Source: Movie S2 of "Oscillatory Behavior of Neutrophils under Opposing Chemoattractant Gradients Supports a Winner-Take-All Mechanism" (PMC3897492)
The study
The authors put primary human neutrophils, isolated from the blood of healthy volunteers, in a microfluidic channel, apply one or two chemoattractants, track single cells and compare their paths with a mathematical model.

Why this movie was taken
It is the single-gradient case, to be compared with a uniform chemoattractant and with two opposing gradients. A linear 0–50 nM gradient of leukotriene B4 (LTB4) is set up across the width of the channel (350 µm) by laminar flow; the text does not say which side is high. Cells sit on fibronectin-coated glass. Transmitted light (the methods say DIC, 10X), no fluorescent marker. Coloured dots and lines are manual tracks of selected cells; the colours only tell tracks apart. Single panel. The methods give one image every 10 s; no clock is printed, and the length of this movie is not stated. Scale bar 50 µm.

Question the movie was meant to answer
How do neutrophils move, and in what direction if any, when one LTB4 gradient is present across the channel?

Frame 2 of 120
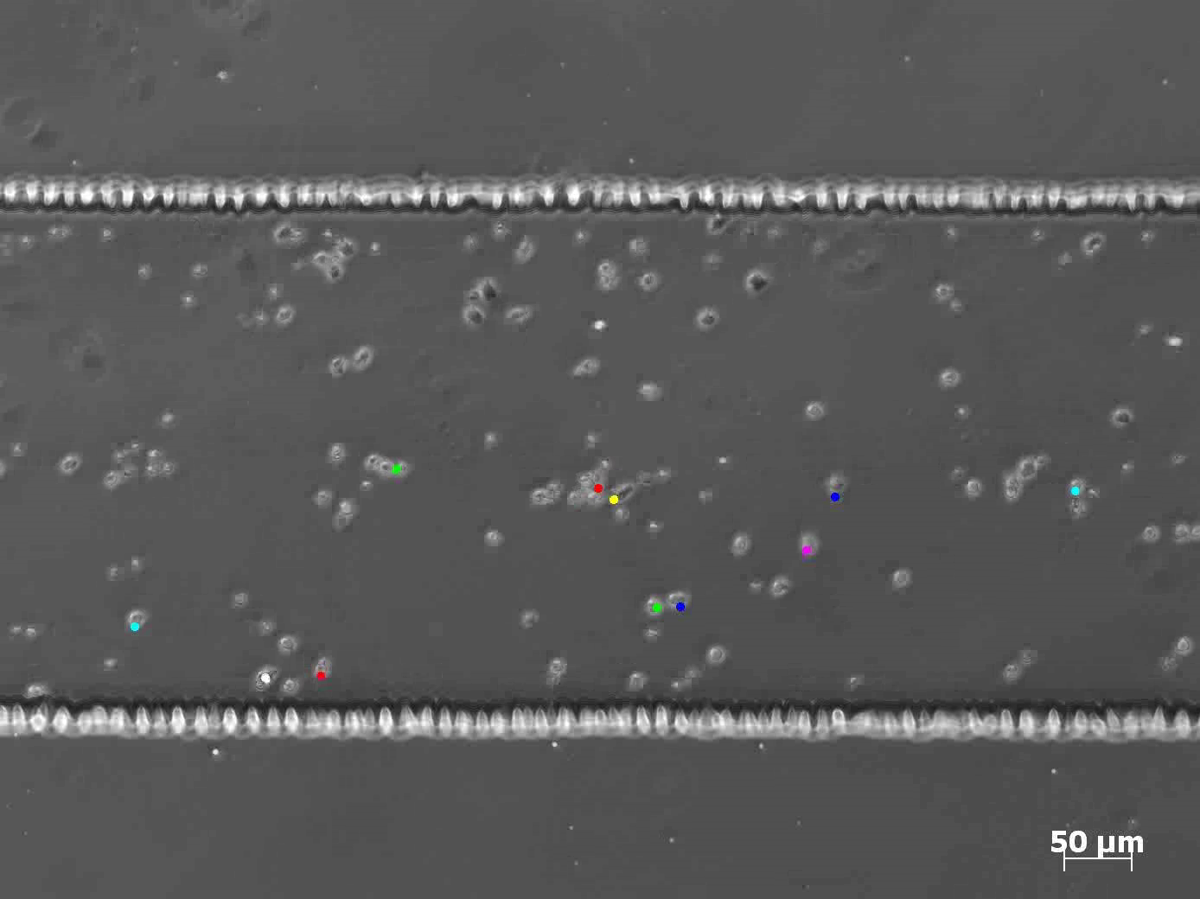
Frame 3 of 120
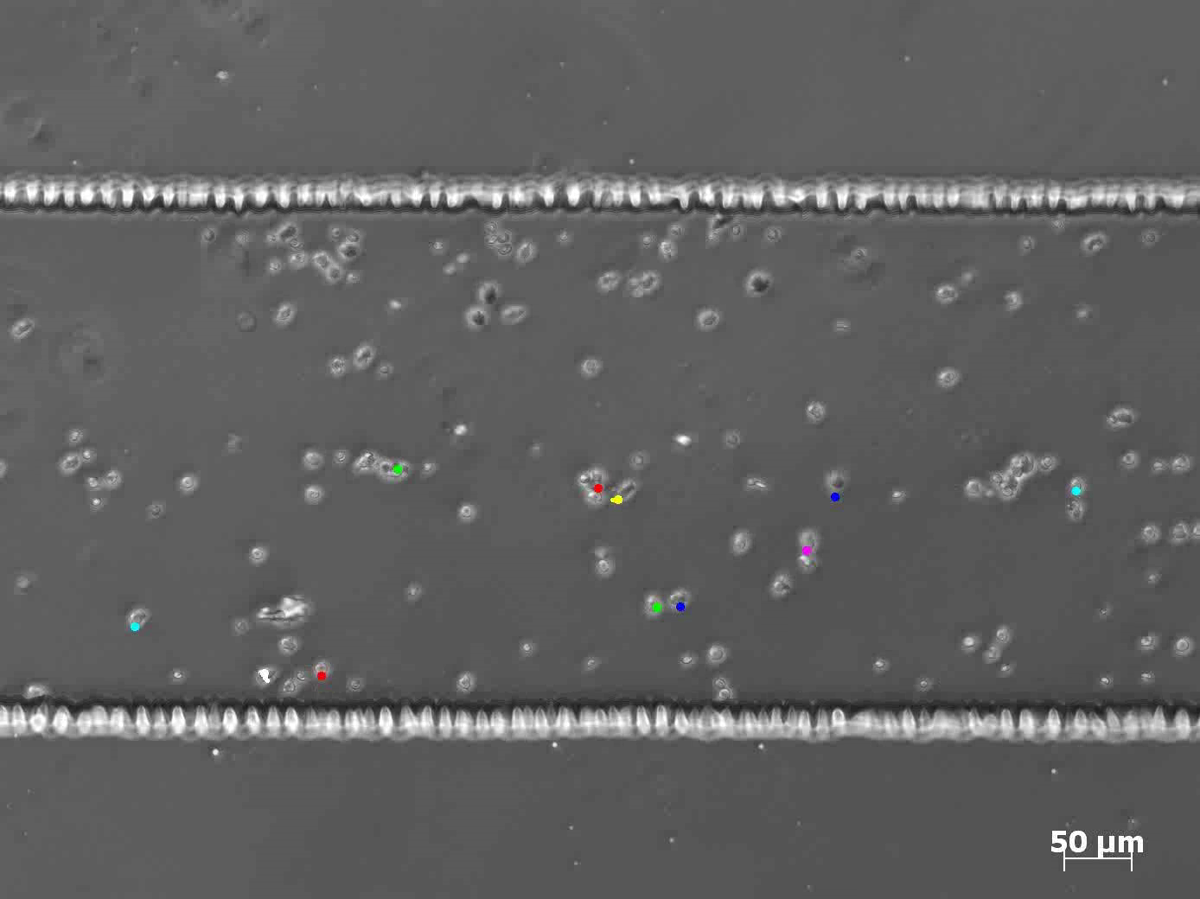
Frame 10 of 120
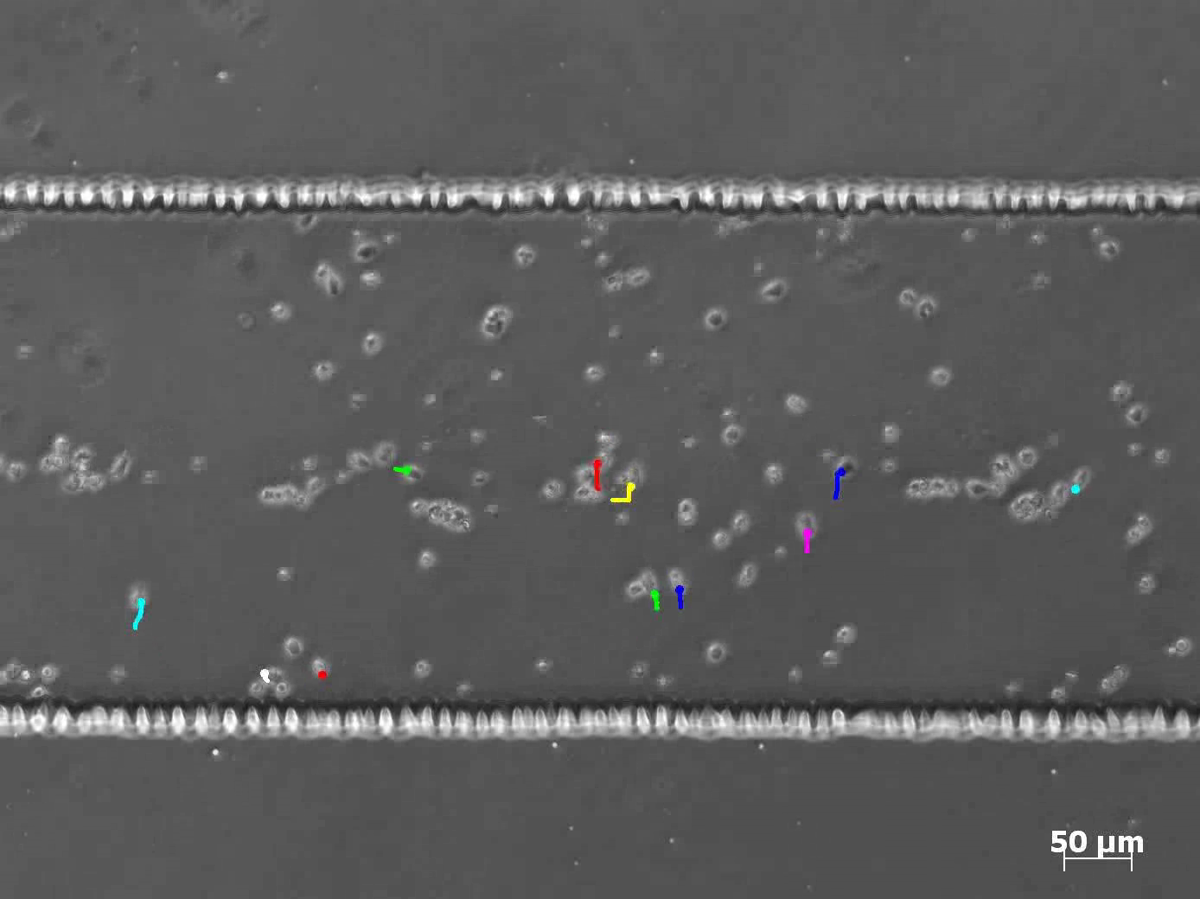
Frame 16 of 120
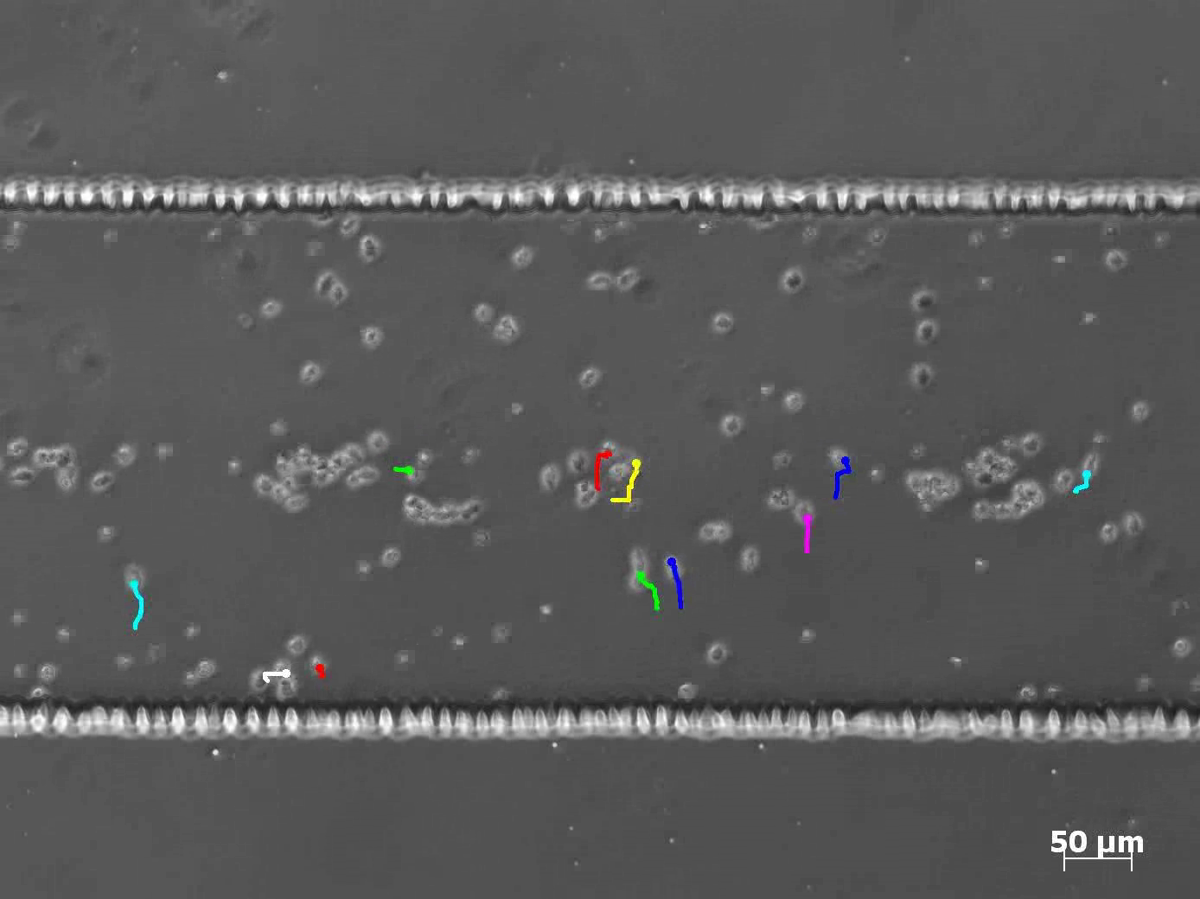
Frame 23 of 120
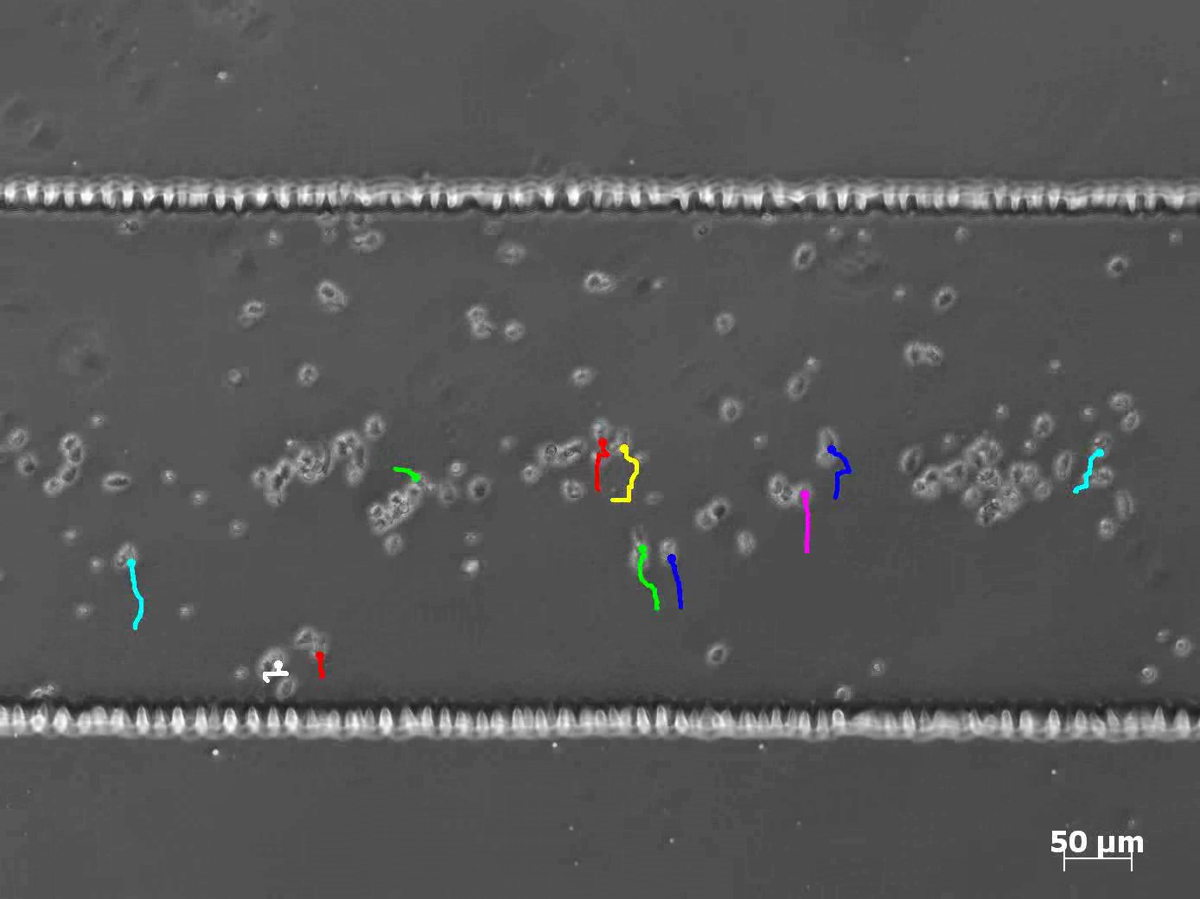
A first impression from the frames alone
Strings and clumps form at the same height early and late, as if cells are supplied along one line. Seen: strings and clumps assemble along one line near mid-channel in frames 2-24. After those cells have climbed or dispersed, new rows and clumps build at nearly the same height in frames 92-120, while the zone between there and the near wall stays sparse. Inference: cells are probably delivered or captured preferentially along one streamline, perhaps a stream interface, or where adhesion first becomes strong enough. The line would then act as a source, so the population's upward shift partly reflects where cells enter. Chemotaxis of individual cells is still visible.

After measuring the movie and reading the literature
A mid-channel lane keeps supplying new neutrophils
In this one chemotaxis movie, loose neutrophils carried by the flow keep arriving near the middle of the channel, after the first third of the movie along one narrow lane, where some stick and then crawl up the gradient, so part of the crowd in the upper half entered there and did not climb from the bottom.

What speaks against the simplest story comes first. The uniform-LTB4 movie has no middle lane, the stream interface cannot be seen, and early isolated arrivals are spread below the line: 7 clear ones at y 499-581 in frames 5-40. So the cause is open, and a single narrow source is shown only after about frame 40, in one movie.

The rows are real. In frames 3-6 they form at y about 480-515 from cells that were absent 10 s earlier; in frames 90-113 new rows build at y about 470-490, again mostly from cells that appear suddenly. The density map shows a rising front and, separately, a ridge at y 460-480 that never moves.

Cells still in the flow, counted as objects present in one frame only, concentrate after frame 40 in a band about 45 µm wide centred near y 470, or 0.54 of the channel width. With 194 events it carries 2.9 times the density of the zone below and 5.8 times that of the zone above. All 6 clear isolated arrivals after frame 40 lie there, 6 of 215 passing cells, against 0 of 150 below and 0 of 120 above. Numbers are small, and the crowded zone above is poorly tested.

Supply feeds the population. Persistent cells rise from about 41 to 88 while the zone below loses about five, with much of the gain before frame 40. Of 61 tracks starting on the line 97% climb, at about 5.6 µm/min. This agrees with the published speed times chemotactic index for this condition, about 0.14 µm/s × 0.65. Chemotaxis is genuine, but the change in density partly records entry at mid-width.

Why there? The device is Y-shaped. Cells near the walls of the two arms would emerge along both outer walls and the junction, which is the pattern seen; this is inference. Upstream gathering by the gradient followed by shedding is a live rival and fits the opposing-gradient movie, whose middle excess is broader. Local shedding fits poorly, since passing and adherent densities do not match (r = -0.18). Flow-aligned rows suggest neutrophils catching neutrophils, but only 4 late pairs were counted and no molecule was tested.

The paper shows only hand-picked tracks, chemotactic index, speed and centreline crossings and mentions neither arrivals nor rows in the passages read. The ingredients are ordinary; the value is a caution for reading population distributions from two-stream devices.

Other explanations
(a) Late row cells crawled from below: a minority. Members appear within 10-20 s; y 500-660 loses about 5 cells while the total gains about 47. The red-tracked cell did crawl into a late row. 0.05 as main cause.
(b) Uniform delivery, adhesion switched on at this height by LTB4: delivery after frame 40 is not uniform, so insufficient alone (0.05). As contributor 0.4: arrivals per passing cell are 6 of 215 on the line, 0 of 150 below, suggestive only. Early arrivals below the line (7) argue against a sharp adhesion threshold.
(c) Detector or overlay artefact: crops show real cells and the denser band above gives fewer single-frame objects. 0.03 for the middle lane.
(d) Upstream cells gathered near mid-width by the gradient, then detached: fits S3 and the absence in S1. In the visible field after frame 40 passing and adherent densities do not match across the width (r = -0.18, 10 bins), so local shedding is unlikely; upstream shedding is untested. 0.35.
(e) Sticky stripe on the glass: cannot explain the lane of passing cells. 0.05.

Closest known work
Nearest opened, apart from the source: PMC7158383 (keyword passages), a review of neutrophil chemotaxis devices. Same: flow-based and Y-shaped devices make gradients across laminar streams, and shear along the channel affects neutrophil movement. Different: the passages read describe no lane of arriving cells and no effect of supply on the population. Left as new: only this measured instance of mid-width supply in a published movie.
PMC3897492 (source, opened): same movie, not reported.
PMC8113856 and PMC4474963 (abstract openings only): neutrophil tethering under flow; no gradient lane.
Strings by secondary capture and stripes of cells laid by laminar streams are known from memory; eight searches did not find the primary papers, so they are leads only.

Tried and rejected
New-track starts alone are unreliable: in the band above 0 of 24 were real. They were replaced by starts minus ends and by arrivals onto empty ground checked by eye. Displacement of passing cells gave no flow direction or speed. The first detector on S1 and S3 split cells and caught overlays; a coarser one was run on all three and still finds the lane in the main movie. The first script returned nothing. My first claim that a narrow line supplies cells throughout was narrowed, because early isolated arrivals are spread below it.

